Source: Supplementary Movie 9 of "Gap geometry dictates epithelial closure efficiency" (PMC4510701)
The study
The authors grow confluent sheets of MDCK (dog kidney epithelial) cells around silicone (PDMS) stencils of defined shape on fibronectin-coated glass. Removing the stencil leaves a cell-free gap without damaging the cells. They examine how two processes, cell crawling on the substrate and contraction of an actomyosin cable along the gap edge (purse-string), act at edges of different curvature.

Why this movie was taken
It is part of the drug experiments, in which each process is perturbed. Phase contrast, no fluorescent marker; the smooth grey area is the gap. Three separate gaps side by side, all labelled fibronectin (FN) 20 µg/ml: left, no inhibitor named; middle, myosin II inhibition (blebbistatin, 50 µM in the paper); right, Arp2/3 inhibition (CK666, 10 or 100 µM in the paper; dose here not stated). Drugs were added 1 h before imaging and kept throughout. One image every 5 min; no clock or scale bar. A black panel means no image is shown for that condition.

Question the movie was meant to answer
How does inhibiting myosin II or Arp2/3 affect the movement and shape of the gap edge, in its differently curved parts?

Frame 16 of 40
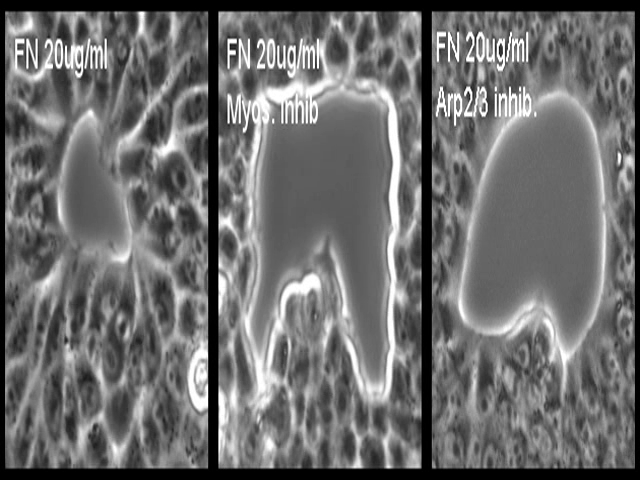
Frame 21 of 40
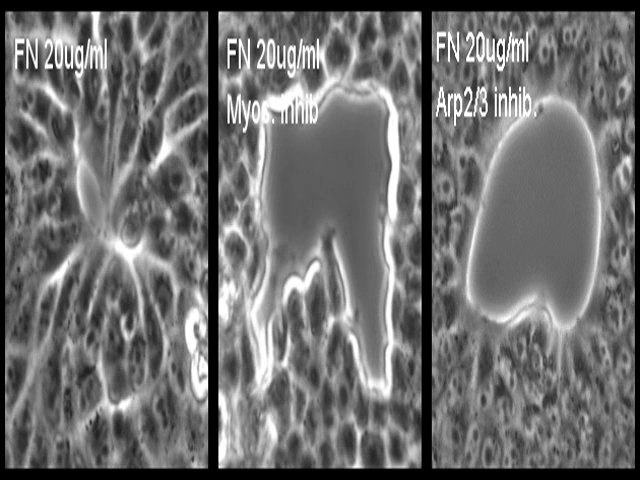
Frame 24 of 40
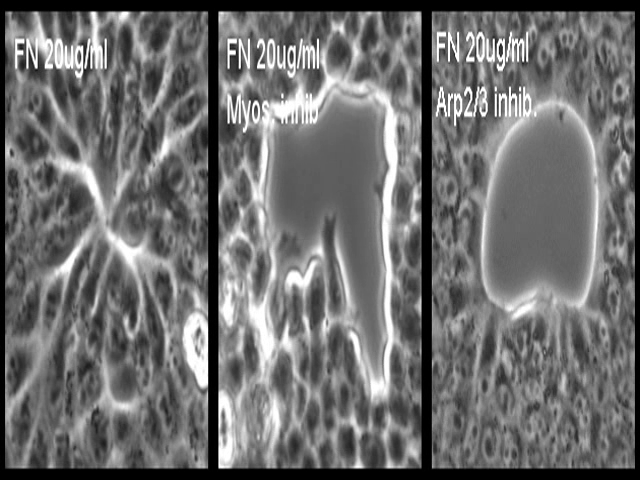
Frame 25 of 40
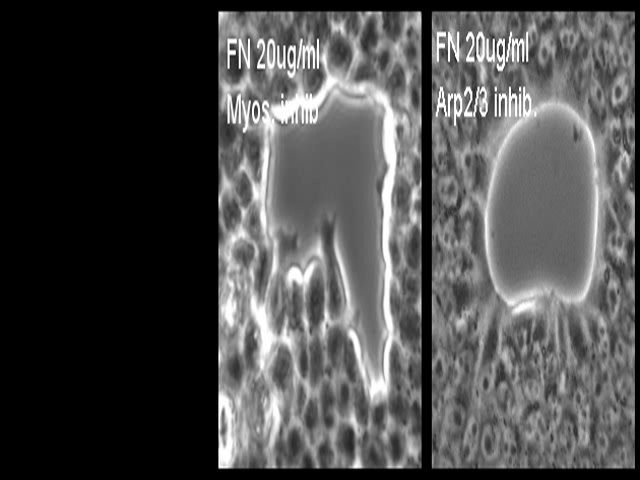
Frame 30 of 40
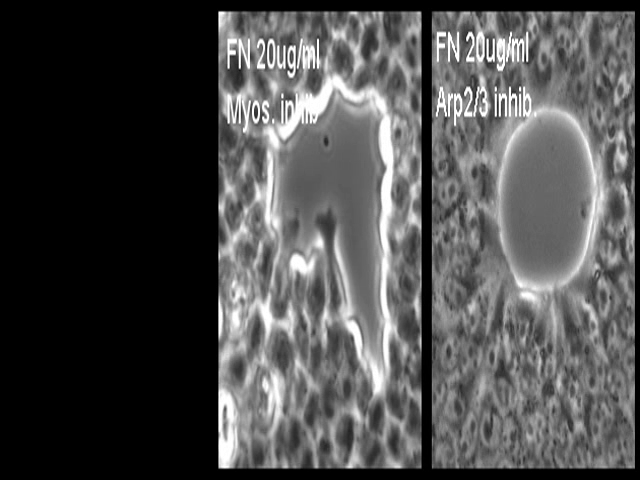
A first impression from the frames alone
Pockets close by side-to-side zipping from their ends, not by a rising arc. Seen: in the narrower pocket (about frames 12-24) and later the deep pocket (about frames 30-40), the tongue flank and facing wall approach and merge beginning at the pocket's end. The pocket keeps a pointed end, whereas the untreated and CK666-treated pockets mostly rise as rounded fronts. Inference: contact between facing protrusions may provide a route for closing narrow concave spaces when cable contraction is weak. Wall separation, rather than curvature alone, would then set when a region closes.

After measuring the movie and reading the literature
Myosin-blocked pockets close side to side, as predicted
In the one gap filmed with myosin blocked, the pockets beside the tongue of cells end up closing mainly because their side walls creep together from a pointed end; the study's own crawling-only simulation shows this, and so does one gap without any inhibitor on low fibronectin, so it is not special to the drug.

A sheet of kidney cells surrounds a gap with a tongue of cells pushing in from below, leaving a pocket on each side. The first reader saw that, with myosin II blocked, the pockets close like a zip, and proposed that wall separation decides when.

What could not be tested comes first. There is one blebbistatin gap, no marker for actin or cadherin, and no set of graded slots, so the force behind the closure is unknown.

Zipping is clear in one of two pockets. On the right, the walls draw together, a bright seam lengthens from about frame 28, and the opening retreats upward; its width near the end falls from 21 to 8 px. The left begins this way but spreading cells then overrun it. Following the same cells shows how much of the end's rise is carried by cells below it: 0.27 and 0.31 in the two blebbistatin pockets after 100-119 px, against 0.60 and 0.53 in control. Against this, over its first 50 px the right pocket's end rose largely with its cells (0.68), so its early closure is front-like. A second measure, sampling cells just under the moving end, did not separate treatments.

The contrast with other conditions is also weaker than claimed. Only two of four control and CK666 pockets broadened; the right CK666 pocket became a cusp with a seam. Both pockets of one gap without inhibitor on low fibronectin zip by eye (fractions 0.29 and 0.40), though their tips widen by frame 12. The paper describes low fibronectin as closing mainly by purse-string, so a weak cable is not required. The movie is squeezed sideways about twofold, making wedges look like slits.

The simplest reading is geometric: creeping walls meet first at the vertex and the meeting point moves outward. The authors' crawling-only simulation does this in both pockets, its legend says the gap sharpens, and the Fig. 5b inset shows pointed arms under blebbistatin.

Separation alone does not set timing. Within a pocket, narrower rows close earlier (rho 0.99), as any wedge would. Between the two pockets, rows starting at 33 px close at frames 16 and 31, because the left walls converge about two to three times faster. Contact-assisted pulling is not excluded, since halos hide the last 10 px, but convergence precedes the seam in 21 of 22 rows.

A neural-tube model already states that a narrower end closes sooner because edges meet sooner. What remains new is descriptive and rests on one gap.

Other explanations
1. Wall separation alone sets closure time (first reader): about 5-10%. FOR: within each pocket, closure frame follows initial width (rho 0.99 L and R), but this is confounded with depth and curvature, as in any wedge. AGAINST: between the 2 pockets, rows starting at 33 px close at f16 (L) and f31 (R); 47 px (L) closes at f19 and 39 px (R) at f35. The mask ends early on the left, yet by eye that level fills by about f24-28 on the left and is open past f35 on the right. Walls in rows 290-330 converge 1.6-2.5 px/frame (L) v 0.6-0.9 (R) in f1-10, so wall speed matters as well.
2. Adhesion-driven zipping: about 7%. FOR: seam left behind; mask narrowing reaches 1.4-1.5 px/frame at w about 10 (rows 340-350, f21-30) and -3.0 at row 300 late. AGAINST/UNTESTED: this is where phase halos merge and the mask fails; the ridge check was too noisy; no cadherin data.
3. Advance of the end as a front (residual cable or tissue traction): about 15% as the main cause; clearly a contributor, and the larger part of the right pocket's first ~50 px (0.68).
4. Optical or display artefact: rejected for the seam; the horizontal squeeze exaggerates narrowness.

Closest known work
PMC4510701 (source, opened): same experiment, and a crawling-only simulation with the same pinched pockets; it does not name or measure a seam.
PMC8126771 (nearest other paper, opened in passages; mouse hindbrain neuropore, 2021): in its crawling-only model closure is faster from one end 'because the gap is narrower near the C2z, so the edges meet sooner'. Same geometric idea; differs in being an embryo and a vertex model, with no blebbistatin-treated notched gap.
PMC12527913 (opened in passages): MDCK notched gaps; blebbistatin gives protrusions at convex and concave edges; the passages read do not describe zipping.
PMC3053312 (opened in passages): crawling can close wounds without a purse-string; no pockets in the passages read.
PMC5339884 (search summary only): zippering in fly dorsal closure.
Left as new: only the description of the seam and the fraction of end rise carried by below-end cells, in one gap.

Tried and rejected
Moving-window tissue/end ratio: blebbistatin 0.40/0.47 lies inside the spread of untreated pockets (0.33-0.63), so it does not discriminate; replaced by following the same cells, where blebbistatin is lower at 100-119 px but not at 50 px in the right pocket. Halo-ridge separation: jumped between cell borders, inconclusive. CK666 right-pocket tracking: patches stuck, discarded. Left myosin mask after about f19: contaminated by lamellae. Pooled width-closure rho 0.75: not evidence for separation, because of the offset between pockets. Tongue-base columns move 11-34 px in total, so small displacements are not trusted.

